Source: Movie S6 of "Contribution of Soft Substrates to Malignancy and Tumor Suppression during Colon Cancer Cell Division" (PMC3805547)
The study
The authors culture human SW480 colorectal adenocarcinoma cells on glass or on polyelectrolyte multilayer films of different stiffness, and follow mitosis by live-cell imaging. Mitotic cells are collected by mechanical shake-off and replated on the substrates.

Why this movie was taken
It follows chromosomes in a cell on the film called E20, a (PLL/HA)24 stratum capped with one PSS/PAH layer pair, apparent elastic modulus about 20 kPa. DNA was labelled with Hoechst for 20 min before shake-off. There are two panels of the same field; they are not labelled, but from their appearance and the methods the left is phase contrast and the right is Hoechst fluorescence (DNA, white on black). Images were taken every 5 min for about 2 h 30 with a 40x objective; the clock in each panel (h:min) runs from 00:00 to 02:25 in the usable frames. No scale bar is visible in the frames provided.

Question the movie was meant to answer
How do the DNA and the shape of a mitotic SW480 cell change over time on this soft substrate?

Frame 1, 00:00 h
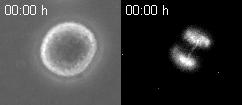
This SW480 colorectal cancer cell is already in anaphase: Hoechst shows its DNA as two compact, roughly parallel plates, so the sister chromatids have separated and are moving toward opposite poles. A mitotic cell gets this far by rounding up under a tense actomyosin cortex, aligning its chromosomes on a microtubule spindle, and then letting separase cut the cohesin that holds sisters together. Next, the spindle midzone should direct a RhoA-driven contractile ring to pinch the cell between the two DNA sets, and the daughters normally re-spread by adhering to the substrate. Because the cell sits on a soft film of about 20 kPa, the experiment asks whether weak mechanical support alters chromosome separation, cleavage or re-spreading.

For now the cell is a nearly perfect sphere with a phase-bright rim, so it is still rounded, with no furrow and no visible spreading. Segregation is not clean: a thin thread of DNA spans the gap between the plates. It is probably a chromatin bridge, from a dicentric chromosome or incompletely resolved sisters, although a stretched lagging chromosome could look similar. SW480 is chromosomally unstable, so one bridge cannot by itself be blamed on the film. If it persists, it could obstruct cytokinesis.

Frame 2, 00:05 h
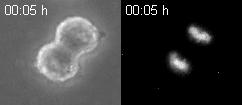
The cell has entered cytokinesis while its chromosomes are still moving apart: in five minutes the sphere has lengthened along the spindle axis and pinched into two lobes, each holding one DNA plate. The furrow lies midway between the plates, as expected if the spindle midzone activates RhoA there and an actomyosin ring constricts the equator. The neck is still about two-thirds as wide as each lobe, so the daughters remain broadly joined. The plates' centres are roughly 40% farther apart, probably through anaphase B, as midzone microtubules slide and the spindle elongates. So far, the soft film has not prevented furrowing or segregation.

The DNA thread is no longer detectable, which weakens the persistent-bridge concern. A trailing chromosome arm may have been reeled in, or a bridge resolved, broken or stretched too thin for Hoechst to show; a small nub on one plate could be its remnant. Both lobes remain round, without clear spreading, and their slightly rough margins may reflect small cortical blebs.

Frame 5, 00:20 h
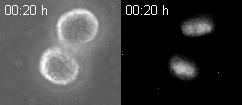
The furrow has finished ingressing and the daughters have entered telophase. The wide neck closed within the first five minutes of this interval, leaving two near-spherical cells linked, at most, by a narrow hazy contact. The contractile ring has probably compacted the spindle midzone into an intercellular bridge, but no midbody is resolved. Closed furrow is not abscission, which in other human cells often takes an hour or more. The DNA sets also moved apart mostly in that first step and then nearly stopped, consistent with the end of spindle elongation.

The new daughters already swing as a pair: from 00:10 to 00:20 the line joining them turns by about 20°, mostly because the lower daughter moves, while its sister nearly stays put. That fits a flexible link and weak hold on the film. The upper plate turns about 40° the same way, so the pair's swing explains about half and rolling of its own cell probably the rest.

Both DNA masses have become broader, dimmer and softer-edged, as expected if falling Cdk1 activity lets chromatin decondense and nuclei reform, though focus drift could add to the dimming. No DNA thread reappears, further weakening the persistent-bridge idea. Both daughters keep phase-bright rims and show no re-spreading yet.

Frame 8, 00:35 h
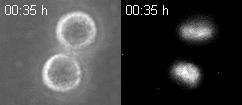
Both daughters remain in a rounded post-cleavage state while their nuclei probably continue to re-form. The Hoechst-stained DNA is somewhat broader and softer-edged: the lower mass has become a plumper oval, while the upper is still bar-shaped, perhaps a flattened telophase nucleus seen edge-on. This fits gradual chromatin decondensation and nuclear import, although focus and brightness changes could exaggerate the growth. Both DNA masses have brightened together, so the earlier dimming was probably largely optical rather than decondensation or bleaching.

The spacing between the DNA masses barely changes, supporting the end of spindle elongation. The pair's swing carries on for one more step, about 9° by 00:25, as the lower daughter moves nearly a fifth of a cell diameter around an almost still sister, and then it stops. The cell bodies become more evenly circular, probably as cortical tension evens out after furrowing. They stay close, with a hazy contact that could hide an intercellular bridge, so abscission cannot be judged. Neither daughter flattens or extends protrusions, which suggests that adhesion to the film is still too weak, or it is too early, for re-spreading.

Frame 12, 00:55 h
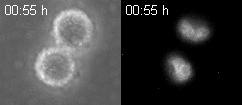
The daughters are still rebuilding their nuclei, and the clearest change is in nuclear shape. By 00:45 the upper DNA has changed from a bar to a cup, its hollow facing away from its sister, and it keeps that form. Telophase nuclei often wrap around the old spindle pole like this, so the indentation probably surrounds the centrosome, although a lobed nucleus is possible in this cancer line. The faint DNA haze on that side at 00:35 suggests that the "bar" was already a cup seen partly edge-on. The lower nucleus stays oval and turns by a few tens of degrees. Its Hoechst looks more even and dimmer, but both nuclei dim together, so a shared focus or illumination change is likelier than decondensation.

The sisters move about 5–10% closer, and their rims now abut, probably through the intercellular bridge or new cell–cell adhesion. Small bumps on their margins come and go, probably cortical blebs. Both bodies stay round, so about 50 minutes after furrowing began there is still no re-spreading on this film.

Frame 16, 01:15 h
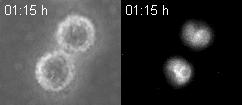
Both daughters are rounding out their nuclei, probably as nuclear import and chromatin decondensation swell them in late telophase or early G1. In the upper nucleus the open cup narrows to a cleft by 01:05–01:10. The cleft is shallower and blurrier at 01:15 but still obvious, so the indentation is filling in without having closed. A transient telophase indentation now looks more likely than a stably lobed nucleus, though tilting of the nucleus could exaggerate the change.

The lower nucleus fills out from an oval toward a disc as its dim flank gains Hoechst signal. It keeps a bright ridge, perhaps folded or overlapping chromatin, beside a darker patch that could be a re-forming nucleolus.

The sisters stay paired at nearly constant spacing, while their axis rocks by about 13° to 01:05 and half returns by 01:15. A flexible link is therefore likely, and abscission remains unresolved. Their margins look rougher, perhaps from blebbing, but neither daughter spreads. Nuclear reassembly is therefore proceeding without visible re-spreading, 70 minutes after furrowing began.

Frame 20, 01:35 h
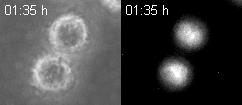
Both daughters continue toward interphase nuclei, probably in early G1, as nuclear import and chromatin decondensation round out the Hoechst-stained DNA. In the upper nucleus, a cleft bordered by a bright chromatin fold is as deep at 01:20–01:25 as it was at 01:15, then grows shallower until the outline is nearly round at 01:35, with only a trace left. In the lower nucleus, the bright ridge and darker patch remain recognisable through 01:30, favouring real internal structure, possibly folded chromatin beside a nucleolus. Softer focus at 01:35 hides that detail and may exaggerate both the smoothing and the slight nuclear enlargement.

The sisters keep nearly the same spacing while their axis rocks by less than 10°. In the last five minutes the pair also shifts together by about a fifth of a cell diameter, so they probably remain attached by a bridge or cell–cell adhesion and only loosely held by the film. The lower daughter becomes a little less circular, with small bumps on its outer margin. These could be blebs or tentative protrusions, but phase-bright rims persist and neither cell has clearly spread, 90 minutes after furrowing began.

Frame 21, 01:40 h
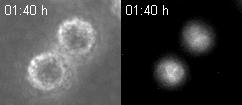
The daughters swing around each other as a linked pair: the line joining them rotates by nearly 20° in five minutes, about twice as fast as the pair's early swing before 00:25 and opposite to the small tilt just before, while the spacing between their nuclei widens by only about 5%. Two unattached cells would be unlikely to keep so close during such a turn, so an intercellular bridge or cell–cell adhesion probably still holds them. The movement also suggests weak anchorage to the film; stage drift could shift the pair but not rotate it.

The lower daughter's margin becomes granular and bumpy on the flank beside its sister, with small bulges outside the bright rim. These are probably blebs or early protrusions, but both bodies remain rounded.

Both nuclei keep their size and near-round outline, and a faint trace of the upper nucleus's cleft persists. Their shared Hoechst dimming is probably optical or bleaching. The lower nucleus now shows branching bright ridges, probably chromatin folds, so its smooth look at 01:35 was largely defocus and decondensation is incomplete.

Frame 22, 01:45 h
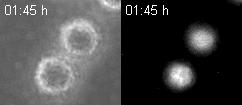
The daughters remain a rounded, linked pair that now rocks back: their axis returns by about 7° of the previous swing, and the nuclei come only 1–2% closer, so most of the slight separation persists. The lower daughter moves more than its sister while the film's texture stays still, so stage drift cannot explain the motion. An intercellular bridge or cell–cell adhesion probably still couples them on weak anchorage, but abscission remains unresolved.

The granular bulges on the lower daughter's inner flank have largely disappeared, leaving a smoother rim with only faint haze. That favours retracting blebs over protrusions that lead to spreading, although a focus change could hide some of them. Neither cell flattens, 100 minutes after furrowing began.

Both nuclei regain Hoechst brightness, so the dimming at 01:40 was mainly optical, not bleaching. The upper nucleus is round and fairly even, while the lower keeps bright, uneven chromatin, suggesting that its decondensation or unfolding is still incomplete.

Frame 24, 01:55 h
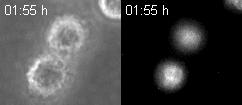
The daughters turn rough at their surfaces, with the cortex probably blebbing again while they remain a coupled pair. By 01:50 the lower daughter's inner flank is granular, and by 01:55 both phase-bright rims are ragged and small rounded bulges crowd the cleft between the sisters. Blebbing is therefore probably recurrent, and the smooth rim at 01:45 was only a pause. One bulge could instead be a midbody or bridge remnant, so abscission remains unresolved. The lower daughter loses some circularity and its inner rim is fainter, possibly an early loss of rounding, but no lamella appears 110 minutes after furrowing began.

The pair shifts by roughly a third of a cell diameter and its axis turns another 6°, with nearly constant nuclear spacing. The neighbouring cell moves differently, so stage drift alone cannot explain this, and anchorage still looks weak.

The upper nucleus becomes dimmer and more diffuse than its sister, probably from a shift in its height and focus, although further decondensation could contribute. The lower keeps its bright chromatin ridge.

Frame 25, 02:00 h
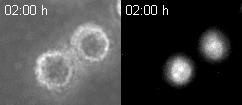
The daughters make their largest swing yet as a pair: the line joining them rotates by nearly 30° in five minutes, back against the drift of the last two steps, while the spacing between their nuclei stays within a few percent. The upper daughter does most of the travelling, roughly 70% of a cell diameter, around a sister that moves about a quarter. This strengthens the case for a flexible link, either an intercellular bridge or cell–cell adhesion, and for weak anchorage to the film. The rounded neighbouring cell shifts the same way while the film's texture stays still, so medium flow probably supplied the push, although cortical activity could contribute.

Both bodies regain smoother, rounder rims, so the lower daughter's lost circularity was not the start of spreading. Granular haze persists between the sisters, probably from blebs or a hidden bridge, leaving abscission unresolved.

The upper nucleus brightens again, so its dimming at 01:55 was largely a focus effect. The lower nucleus keeps two bright chromatin patches beside a paler flank, suggesting its chromatin remains unevenly packed.

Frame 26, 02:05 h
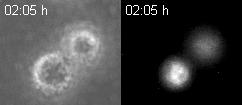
The upper daughter has probably risen off the film while staying linked to its sister. Its Hoechst signal becomes wide, faint and featureless in five minutes and its phase rim breaks into a small ring inside a broad halo, while the lower nucleus stays bright and structured. A height change in this one cell explains that better than stage defocus, bleaching or rapid chromatin dispersal, so neither the enlarged nucleus nor the small ring is a real size change. The nuclei also come about 7% closer in projection, as a modest tilt of the pair would produce. With the film below, upward is the likelier direction, although the frames cannot prove it.

The pair rocks back in plane by only about 7°. The bridge or cell–cell contact thus seems stronger than this daughter's hold on the film, two hours after furrowing began.

The lower daughter's margin turns granular again, probably blebbing, without spreading. Its nucleus retains bright chromatin patches around a darker area, possibly a nucleolus.

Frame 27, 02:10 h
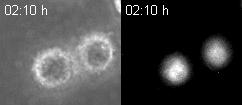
The upper daughter has probably settled back toward its sister's level while the linked pair keeps pivoting. In five minutes its Hoechst signal contracts from a broad, faint haze to a compact, brighter nucleus, and its phase rim becomes a full-sized ring again. This quick reversal, with the sister nucleus staying bright throughout, strengthens the case for a temporary height change and against bleaching or chromatin loss. The nuclei move about 10% farther apart in projection, as a tilted pair of roughly 25° would do on lying flatter, although some true separation is possible.

The line joining them also turns by nearly 20°, mostly through movement of the upper daughter, so its hold on the film still looks weak. Granular material fills the gap between the bodies, probably blebs around a bridge or adhesive contact; abscission remains unresolved.

The lower nucleus keeps a bright chromatin patch beside a paler flank. Both daughters stay round with rough margins and no spreading, 125 minutes after furrowing began.

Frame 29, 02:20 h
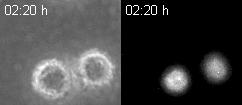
The daughters remain a coupled, rounded pair and now travel mainly together. Their axis hardly turns by 02:15 and changes only about 6° overall, while most of the movement comes in the last five minutes. Part of that step is stage drift, because the film's own texture shifts the same way by about a sixth of a cell diameter. Relative to the film, the upper daughter still moves about a third of a diameter and the lower about a fifth, so anchorage still looks weak. The nuclei come about 7% closer by 02:15 and then nearly hold that spacing, so the wider gap at 02:10 was not lasting separation. Granular material between the sisters may be blebs or a bridge, leaving abscission unresolved.

The lower nucleus looks more even by 02:20, with its bright ridge reduced to weaker patches, from continuing decondensation, nuclear rotation or focus. The sharp speck over the upper nucleus is a fixed camera spot, not condensed DNA or a micronucleus. Neither daughter spreads, 135 minutes after furrowing began.

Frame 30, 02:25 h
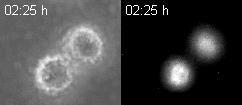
The daughters swing as a linked pair again: their axis turns by nearly 30° in five minutes, as large as the swing at 02:00 but in the opposite direction, while nuclear spacing stays within about 2%. The upper daughter travels roughly 60–70% of a cell diameter around a sister that moves much less. A flexible bridge or cell–cell adhesion therefore still probably outcompetes its hold on the film. Its Hoechst signal also broadens and softens, probably because it has shifted in height.

The lower nucleus again shows bright patches around a darker area, so its evenness at 02:20 was more likely rotation or focus than lasting decondensation.

Both bodies remain round with granular, probably blebbing margins, 140 minutes after furrowing began. On this film, the cell segregated its DNA, cleaved and rebuilt nuclei, but its daughters never visibly re-spread, and abscission stays unresolved. Weak adhesion to the film is one possible cause. In the study's glass movie, however, one daughter broadens only modestly and neither clearly flattens about two hours after furrowing, so slow recovery after shake-off or Hoechst phototoxicity could suffice, and single cells cannot establish a stiffness effect.

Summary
This SW480 cell completes chromosome segregation and furrowing on the soft film, but its daughters stay rounded. At 00:00 the sister chromatids are in anaphase inside a sphere. By 00:05 the equator constricts, presumably through an actomyosin ring positioned by the spindle midzone, while the DNA plates separate further. The furrow closes by about 00:10 and chromosome separation nearly stops. Telophase nuclei then rebuild: one is a cup from about 00:45, probably curved around its spindle pole, which narrows to a cleft and fades to a nearly round nucleus between 01:35 and 01:45. Its sister fills out from an oval and keeps uneven chromatin. Falling Cdk1 activity and nuclear import probably drive these changes, though neither is imaged.

The daughters rock as a pair at nearly constant spacing from the start: about 30° between 00:10 and 00:25, then gently, then in swings of 20–30° from 01:40, with one temporarily changing height at 02:05. An intercellular bridge or cell–cell adhesion probably holds them together while their grip on the film is weak. Their surfaces probably bleb intermittently, but neither daughter visibly spreads by 02:25, and abscission is unresolved.

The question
The movie answers the descriptive question clearly for late mitosis, but only partly for the whole process. The DNA goes from two anaphase plates (00:00) to separated telophase masses (00:20), a cup and an oval (00:55), then two rounded nuclei (01:45–02:25). The cell goes from a sphere (00:00) through a furrowed doublet (00:05) to two round, paired cells, which remain unspread at 02:25. Earlier mitosis, final abscission and any later spreading are not shown. The pattern fits weak adhesion to a soft film, but the companion movies do not single out this film. On glass one daughter broadens modestly and neither clearly flattens about two hours after furrowing; on the E50 film the daughters also stay round, granular and swinging. With one cell per substrate, stiffness cannot be shown as the cause; film chemistry, shake-off and Hoechst phototoxicity are alternatives.

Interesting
First, a DNA thread joins the plates at 00:00 and is undetectable at 00:05. It could be a resolving chromatin bridge or a trailing arm. I am confident it was present but unsure of its identity or fate. A fainter DNA strand also spans the separating masses in the E50 movie, while none is visible in the glass cell. Faster imaging of H2B with PICH and BAF, and later scoring of micronuclei and DNA damage, would help.

Second, the daughters are each about 0.7 times the parent's diameter. If all are spheres, their combined volume is a quarter to a third below the parent's, perhaps reversing the osmotic swelling reported in mitosis (PMC7423972). Another study instead found that volume recovers from a metaphase minimum before abscission (PMC2198941), so confidence is low; flattening, blebs and phase halos also distort size. Three-dimensional volume imaging through division would test it.

Third, the pair's swings repeatedly reverse, and the more mobile daughter changes: the lower one in the early swing, mostly the upper one from 02:00. Neither is therefore clearly the fixed anchor. The film's own texture barely shifts, except at 02:20, so the swings are real. Coupling is likely. In human fibroblasts kept from adhering, cytokinesis stalls with the intercellular bridge uncut (PMC5823655), so weak adhesion might prolong the tether here. Imaging tubulin, E-cadherin and paxillin, then cutting the bridge by laser or blocking E-cadherin under controlled flow, could separate these possibilities.

